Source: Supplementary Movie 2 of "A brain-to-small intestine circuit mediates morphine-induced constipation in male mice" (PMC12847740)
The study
The authors give mice morphine, which causes constipation, and examine whether brain neurons connected to the small intestine are involved, using viral tracing, calcium imaging and manipulation of neuronal activity.

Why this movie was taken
To view activity of neurons in the dorsal motor nucleus of the vagus (DMV), a brainstem nucleus, in freely moving male C57 mice. A retrograde Cre virus in the small intestine wall and a Cre-dependent GCaMP6m virus in the DMV restrict the calcium sensor to DMV neurons projecting to the intestine (labelled DMV ACh, cholinergic). Grey-scale fluorescence, brighter when calcium rises, was filmed through an implanted 0.5 mm GRIN lens with a miniature microscope. Left panel: before morphine; right panel: after morphine (dose used in the study 10 mg/kg, intraperitoneal). The methods describe motion correction, but whether it was applied to this clip is not stated. Played at 2x speed; the printed clock runs from 00:00:00 to 00:40:58, apparently min:s:hundredths (about 41 s), judging by the clip length. Scale bar length not stated.

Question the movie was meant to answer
Does the calcium activity of these DMV neurons differ before and after morphine, and if so how?

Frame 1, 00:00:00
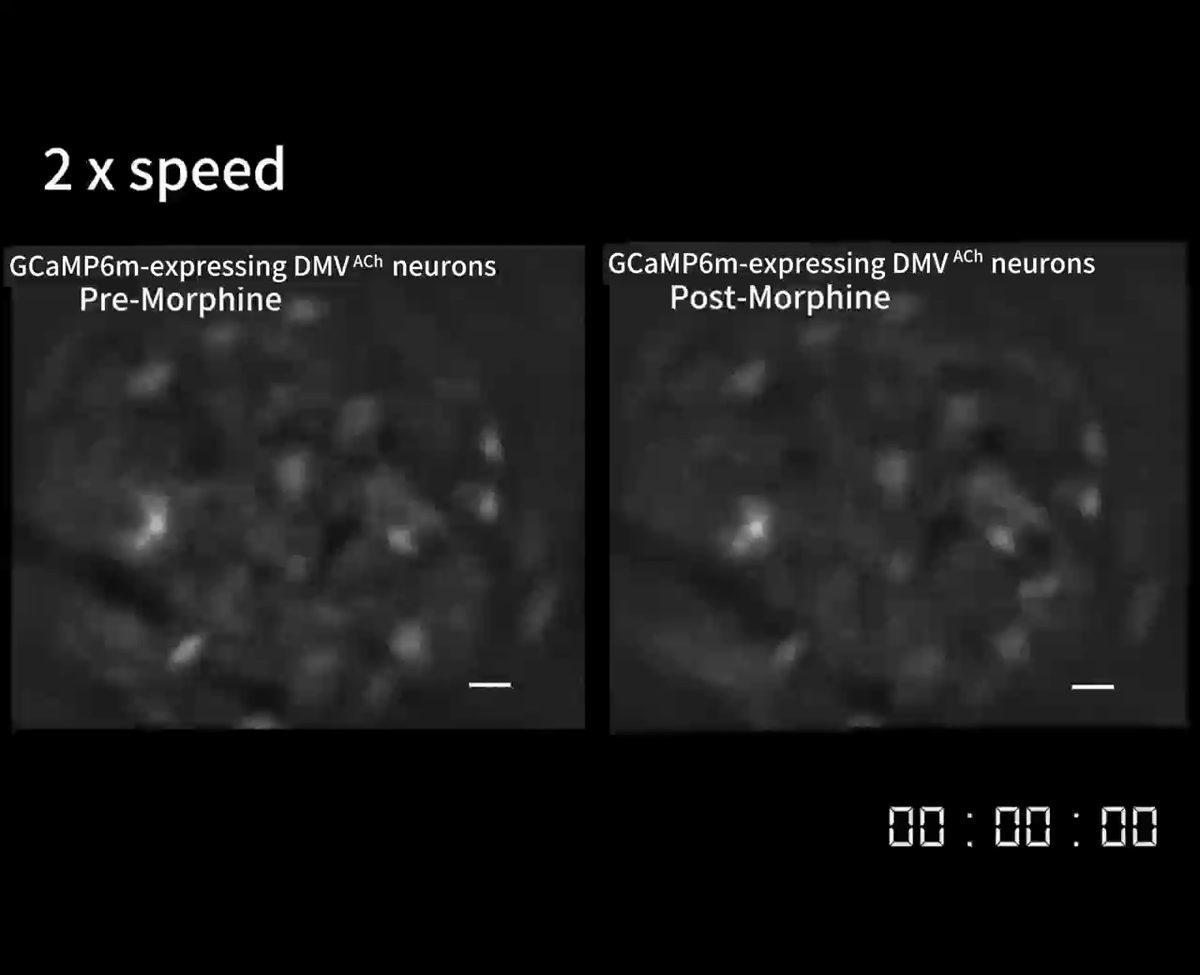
These DMV neurons are parasympathetic motor neurons of the vagus. Their axons leave the brainstem and release acetylcholine onto enteric neurons, which in turn adjust contraction and secretion in the intestine. In other work, DMV neurons fire slowly on their own, and GABA and glutamate inputs from the neighbouring nucleus of the solitary tract tune that rate. Each spike admits calcium, which GCaMP6m reports as a smoothed, slower rise in fluorescence. Morphine could change this output through µ-opioid receptors on the neurons, on their inputs, or indirectly through the gut, and the movie asks whether their calcium activity shifts.

At clock zero, roughly a dozen cell bodies stand out from diffuse signal, probably out-of-focus cells and neurites, and a dark band crossing the tissue is probably a blood vessel. The matching layout shows that the same neurons are being compared before and after the drug. Most look similar, including the brightest cell beside the dark band. An elongated cell below that band is brighter before morphine, whereas a cell near the lower right cluster is clearer afterwards. Brightness in one frame also reflects sensor level and focus, so it cannot yet tell us which neurons are firing more; that needs transients over time.

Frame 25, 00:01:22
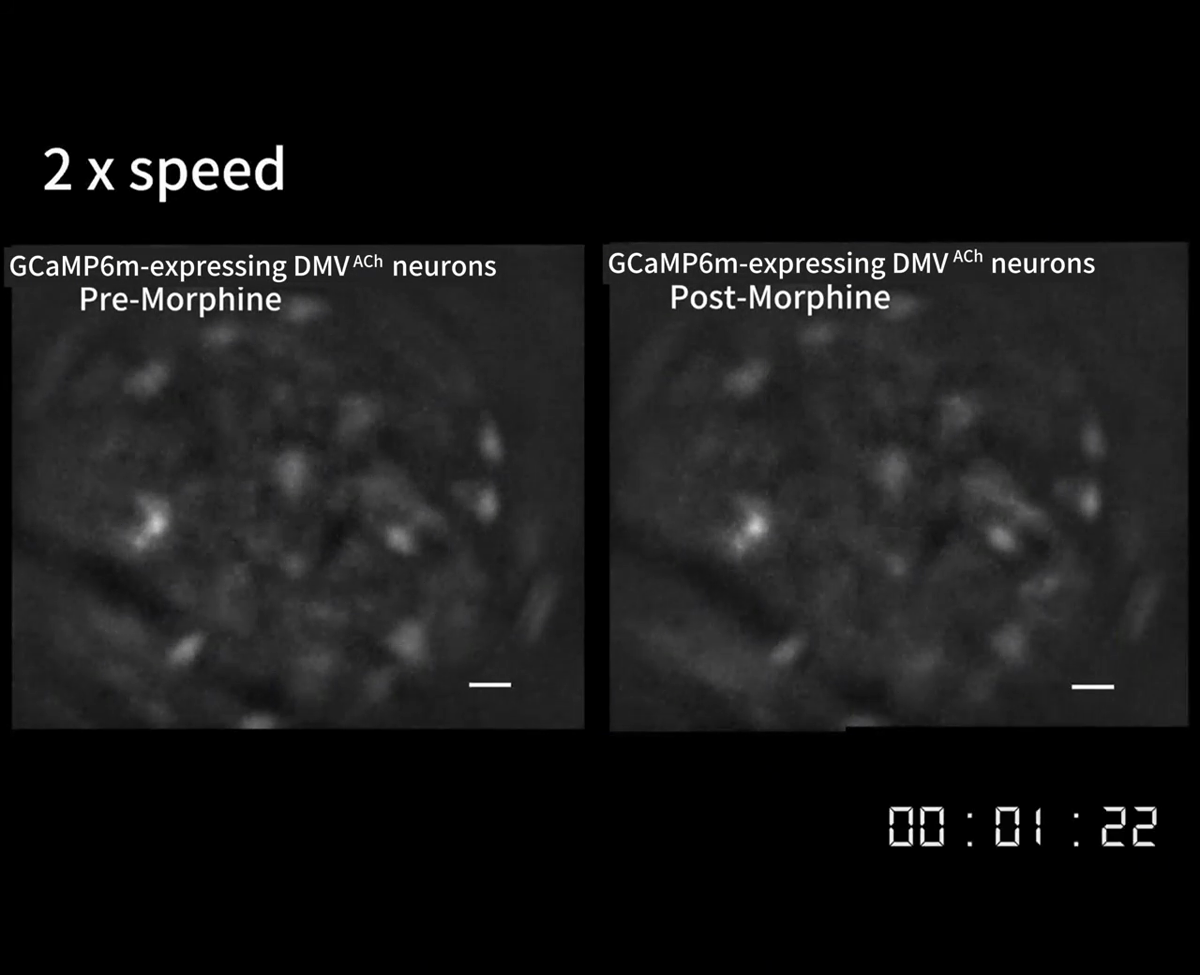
Most of these vagal motor neurons hold steady calcium over this first 1.4 s of clock time, in both recordings. The brightest cell beside the dark band, the central cells and the small cell below the band keep nearly the same signal, and the first frames' coarser compression accounts for most of the apparent change in texture. Steadiness does not mean silence: slow, regular firing could blur into a constant GCaMP6m level, as could sensor-rich resting cells.

A few sites lose signal instead. After morphine, the cell near the lower right cluster fades from a distinct curved shape to a faint patch, and a faint band across the upper field fades with it. Before morphine, diffuse signal beside the brightest neuron also sinks. Falls lasting about a second at separate sites, while their neighbours stay visible, would fit calcium being pumped out after firing that began before the clip, although a small focus shift could contribute. The curved cell's earlier prominence therefore looks temporary rather than a fixed drug difference, and these few decays cannot yet show whether morphine changes activity.

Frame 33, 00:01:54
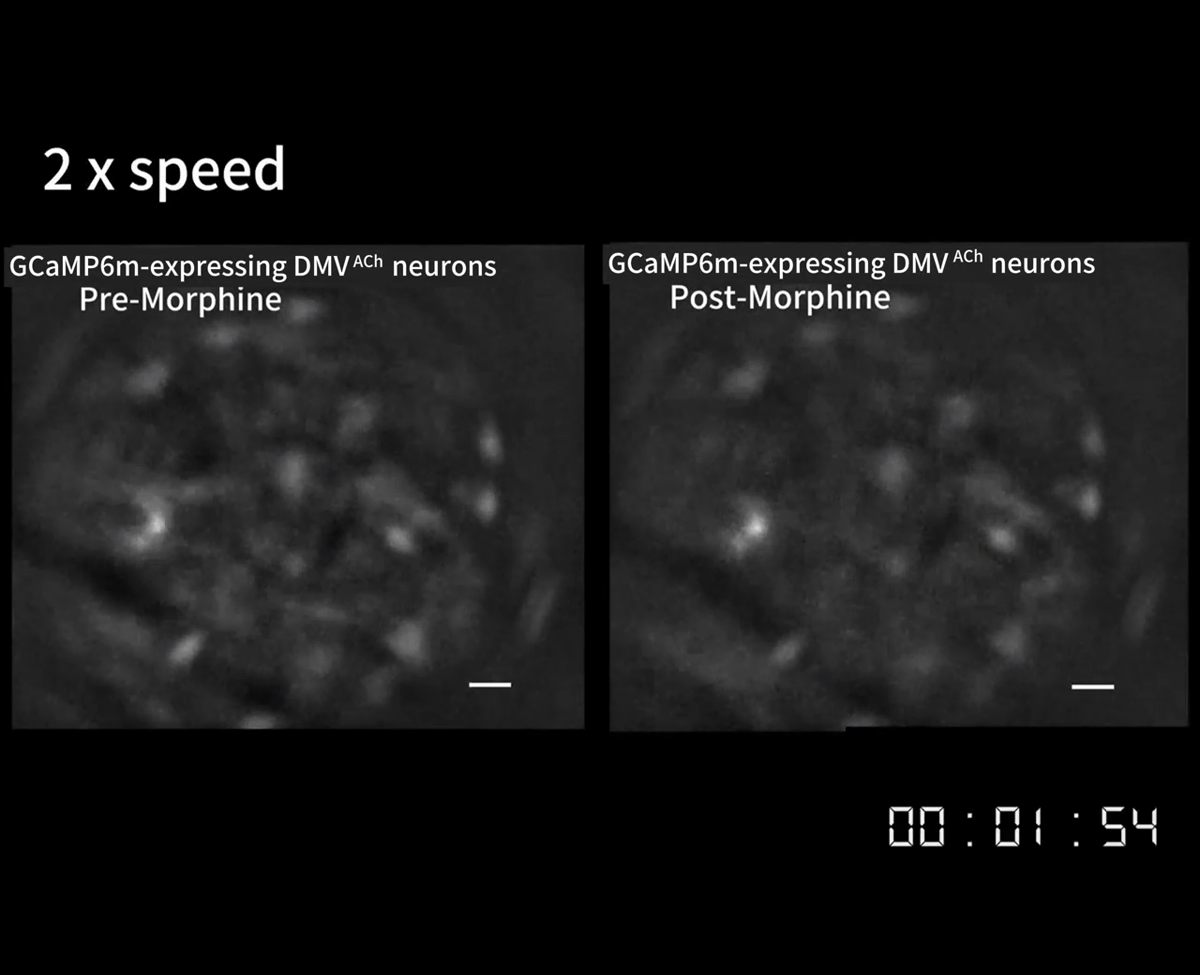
Before morphine, calcium probably rises in several labelled processes at once, while most cell bodies change little. The streak beside the brightest vagal motor neuron, running on toward the central cells, had been sinking and now gains about 40% within roughly 0.4 s of clock time. A fainter streak and diffuse signal in the lower field strengthen with it, as does a cell near the upper edge, by about 10%. The rise is fast enough for GCaMP6m, and shared synaptic input reaching the dendrites of several of these neurons could produce it.

The brightest neuron barely changes in brightness. The vessel-like band and the tissue above that neuron darken along the flanks of the brightened streak, where background filtering would probably produce such edges, so this is weak evidence for a change in blood absorption. A small shift in depth could still sharpen many sites together, and nothing here excludes it.

After morphine, the cell bodies stay steady and no comparable streak appears. This one brief difference does not yet show that the drug suppresses activity.

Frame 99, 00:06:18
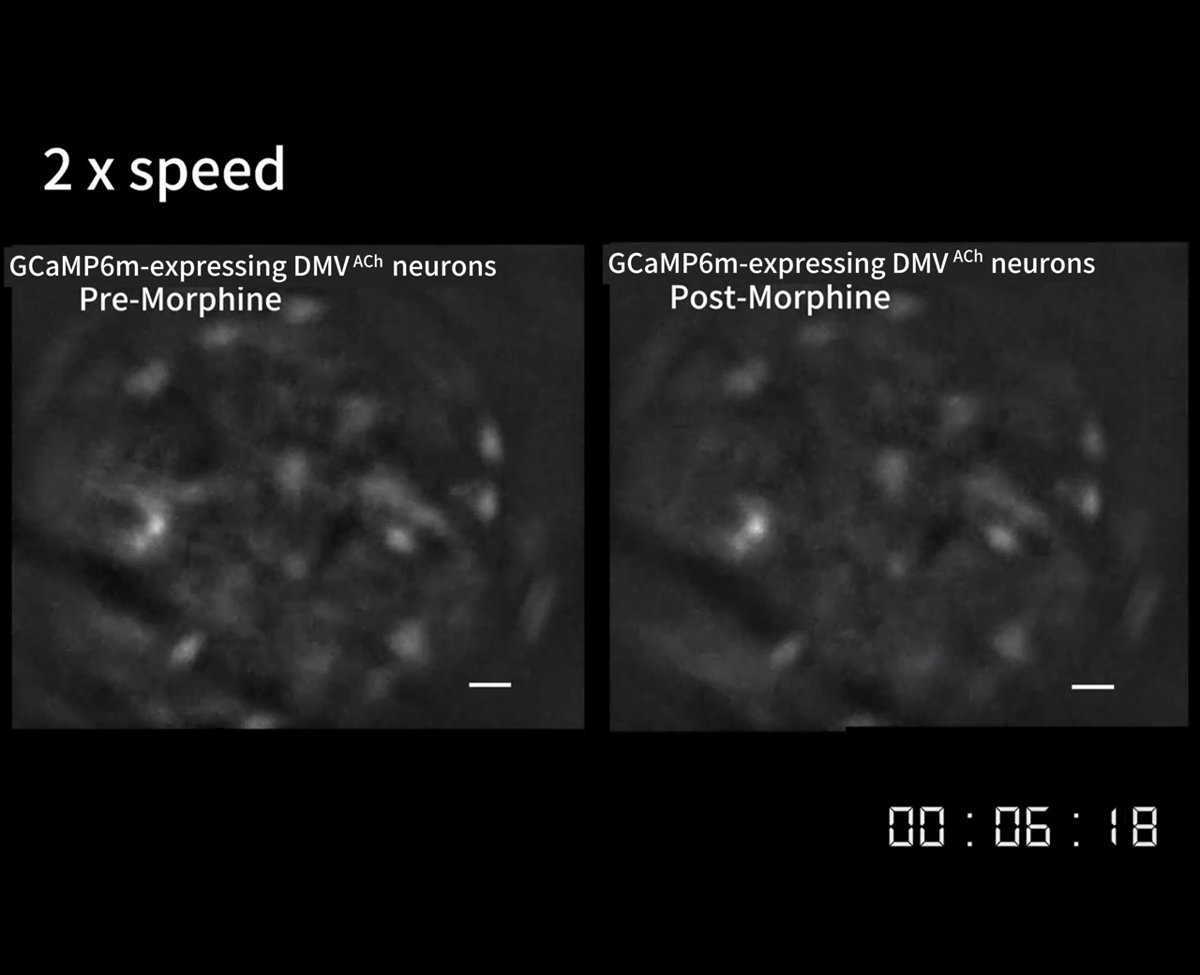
Before morphine, one vagal motor neuron, or a pair of overlapping ones, raises its calcium late in this interval. The elongated profile just above the small bright cell, right of centre, stays diffuse until about 5.6 s, then brightens and sharpens by 6.3 s. The adjacent bright cell and the central cells barely change, so a local burst of firing or synaptic drive is more likely than a shift of the whole field. Its counterpart after morphine has been a distinct streak since the clip began and holds that level without a new rise, so that cell may already be active on the drug.

The streak beside the brightest neuron dips briefly near 2.3 s, then stays on a plateau for over 3 s. A single brief burst should largely have decayed by then, so sustained input or a lasting change in depth fits better than one short dendritic transient. The fainter streak in the lower field peaks near 3 s and sinks over the next 2 to 3 s, as a transient would.

After morphine, the cell near the lower right cluster finishes fading by about 5 s and most others hold steady. One rise on one side remains too little to establish suppression.

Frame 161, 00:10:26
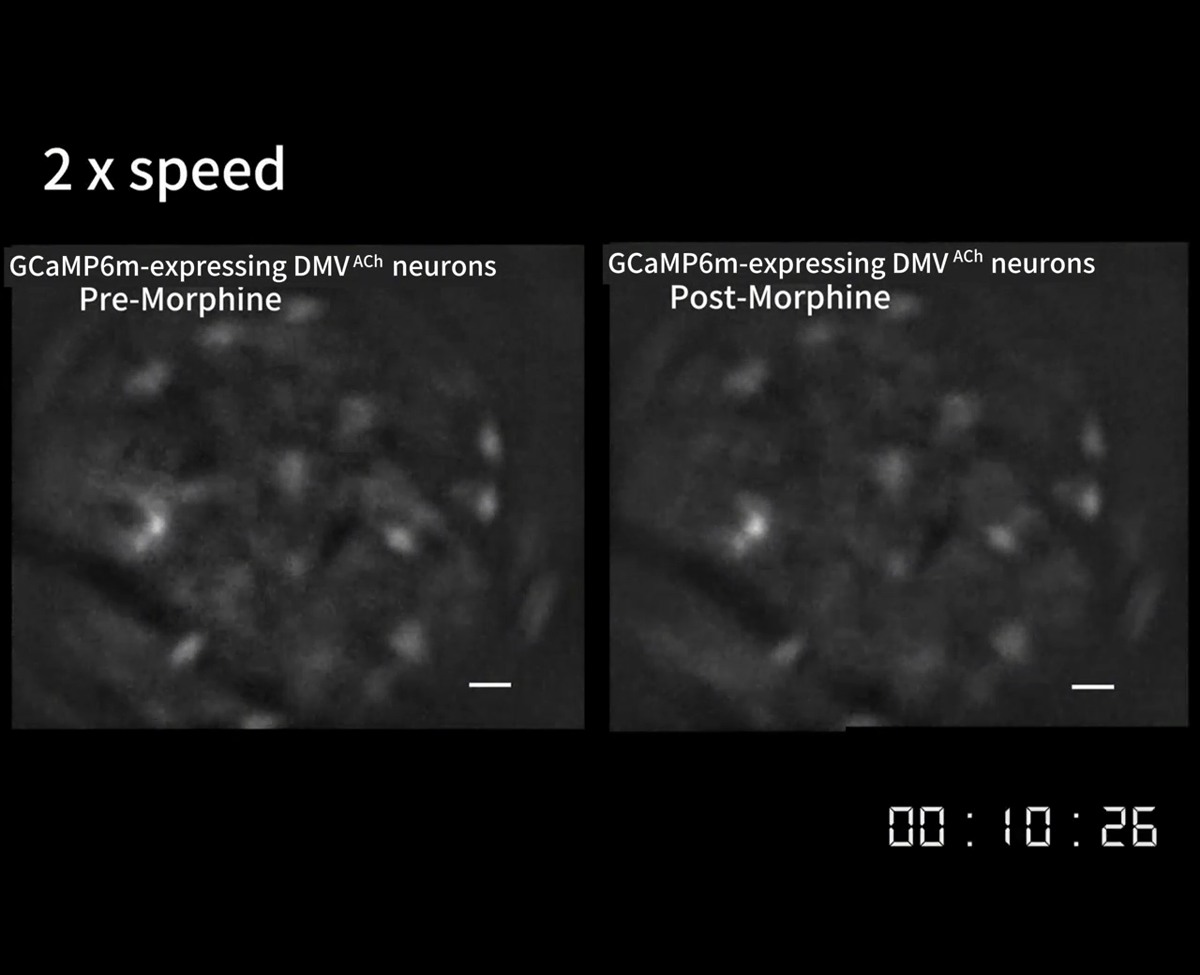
Before morphine, the vagal motor neuron (or overlapping pair) that had raised its calcium now returns toward rest. Its elongated profile peaks near 6.8 s, loses half of its rise in about 0.6 s and is diffuse by 8.6 s, with a small partial recovery afterwards, while the small bright cell beside it changes little. This local decline fits the end of a burst, with pumps and exchangers removing calcium as GCaMP6m unbinds it. If the clock follows the 2x playback, the real decay lasted about twice as long.

After morphine, the counterpart, bright since the clip began, holds until about 7.5 s and then fades smoothly to a diffuse patch by about 9.5 s. These neurons can therefore still carry calcium signals after the drug. The small bright cell beside it begins to dim from about 9 s, after the elongated profile has mostly gone, so the two losses are not one shift in depth.

The streak beside the brightest neuron persists before morphine, further weakening a single-burst explanation. Most other cells hold steady, so suppression remains unproven.

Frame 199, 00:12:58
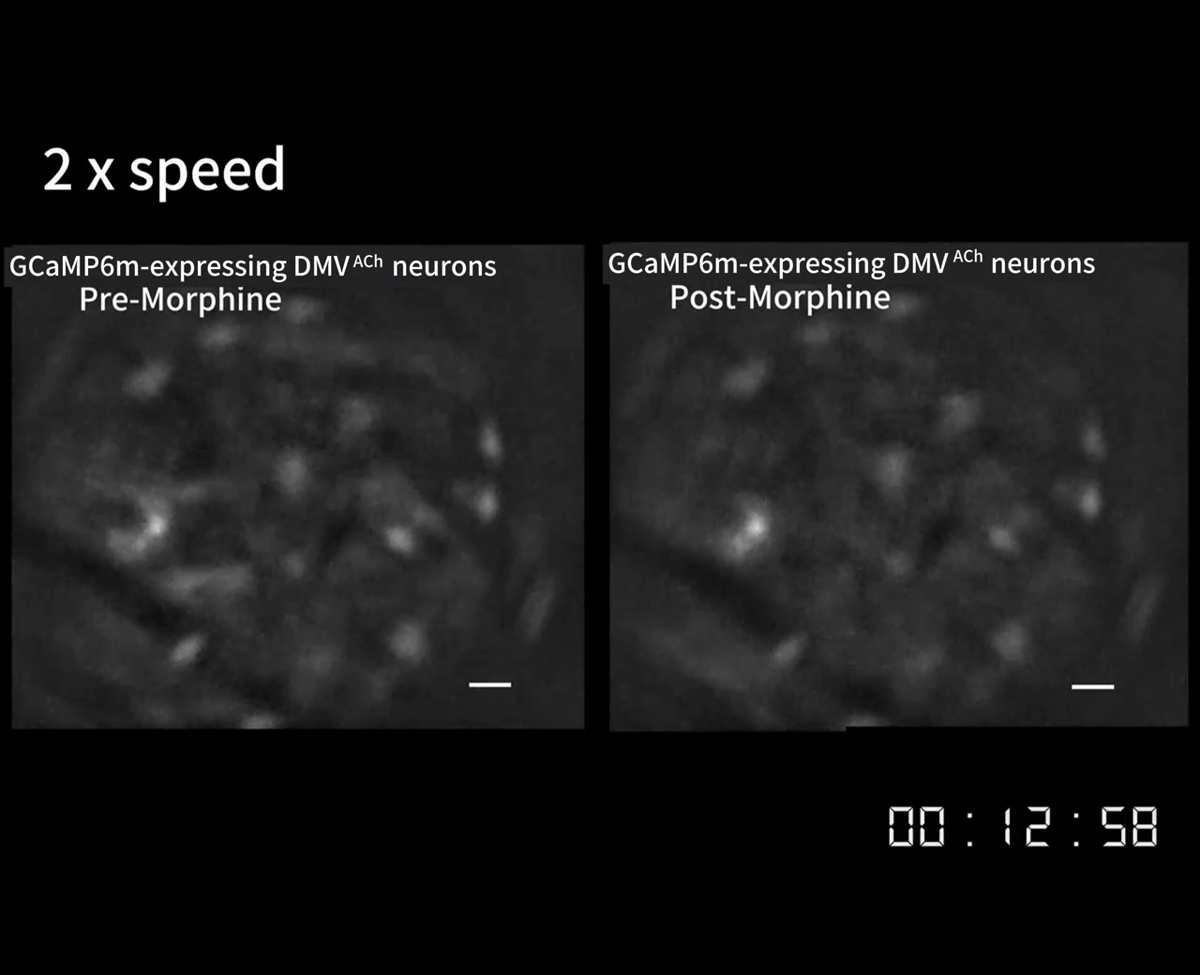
Before morphine, calcium probably rises in a process or elongated cell lying between the brightest vagal motor neuron and the vessel-like band. That region is only diffuse until about 11.9 s and becomes a clear streak by 12.4 s. Such a fast onset, with the central cells holding steady, fits local firing or synaptic input. In other work, DMV neurons have long dendrites that can carry signal well away from the cell body, but no parent cell can be traced here. The brightest neuron's lower edge then brightens and extends outward by 13.0 s, and a streak appears in the upper field in the last 0.13 s. Three sites starting at different moments, while compact cells keep their level, argue against one tilt or depth change.

The elongated profile beside the small bright cell dims by about 12.0 s and partly recovers, suggesting modest fluctuation rather than one burst.

After morphine, no matching streak emerges, and the small bright cell keeps dimming while the other cell bodies stay steady. The contrast now favours livelier activity before the drug, though process-like signals carry most of it.

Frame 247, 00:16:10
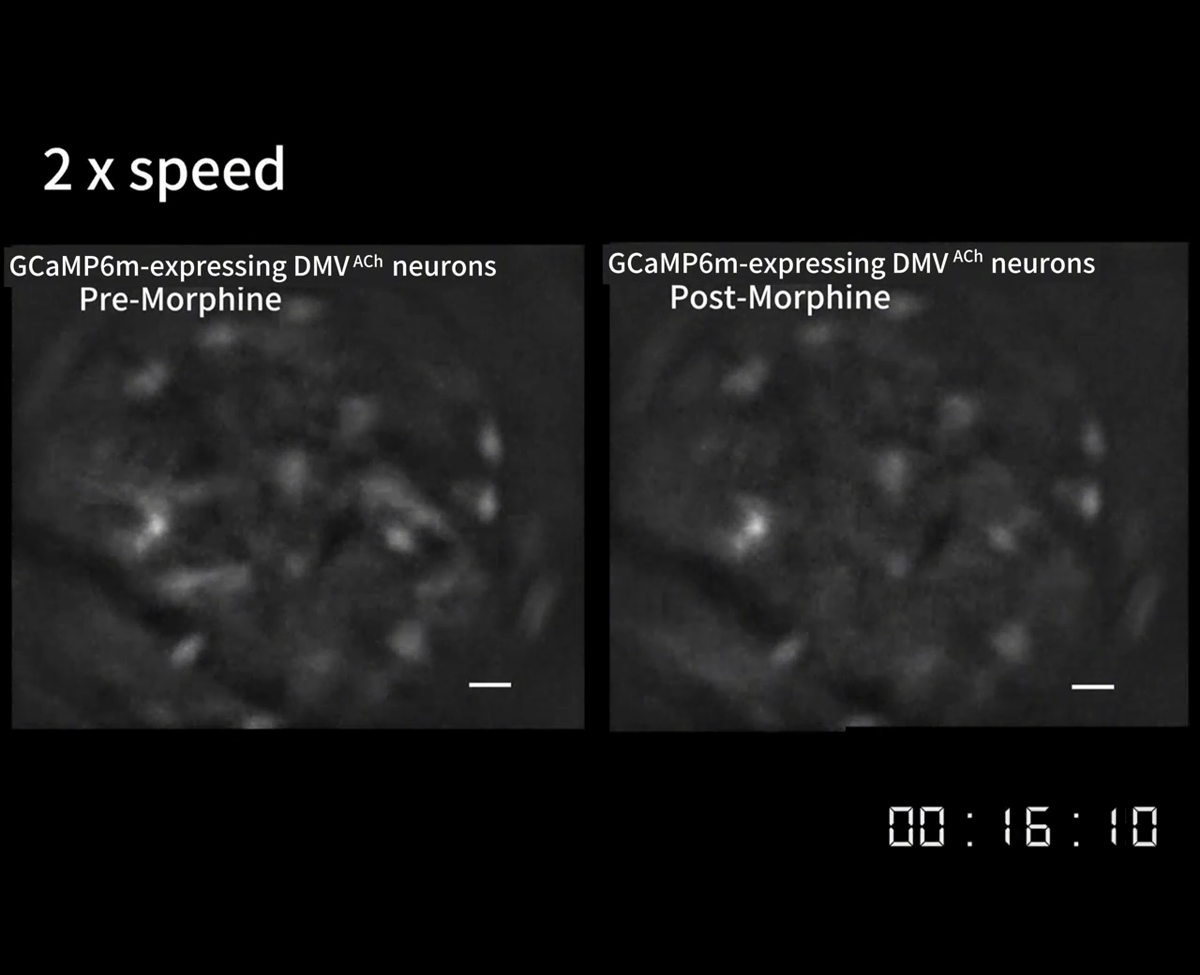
Before morphine, the vagal motor neuron, or overlapping pair, beside the small bright cell raises its calcium again. Its elongated profile stays diffuse until about 15.1 s, brightens by 15.4 s and is sharp by 16.2 s, while the small bright cell and the central cells hold nearly steady. This repeat of the rise near 6 s supports recurrent bursts, perhaps driven by intermittent input from the solitary tract nucleus, though the input itself is not visible. A second neuron, beside the lower right cluster, also starts to rise from about 14.5 s.

The streak between the brightest neuron and the vessel-like band persists for over 3 s with repeated dips and recoveries, as if successive bursts kept refilling it. The brightest neuron's lower edge sinks back within the first 2 s. The upper-field streak decays smoothly over about a second and flickers once more near 14.8 s, the fast rise and slower fall of a calcium transient.

After morphine, the counterpart of the bursting cell stays diffuse and the small bright cell dims further, while the others hold steady. This adds a repeated, cell-level contrast favouring quieter activity after the drug.

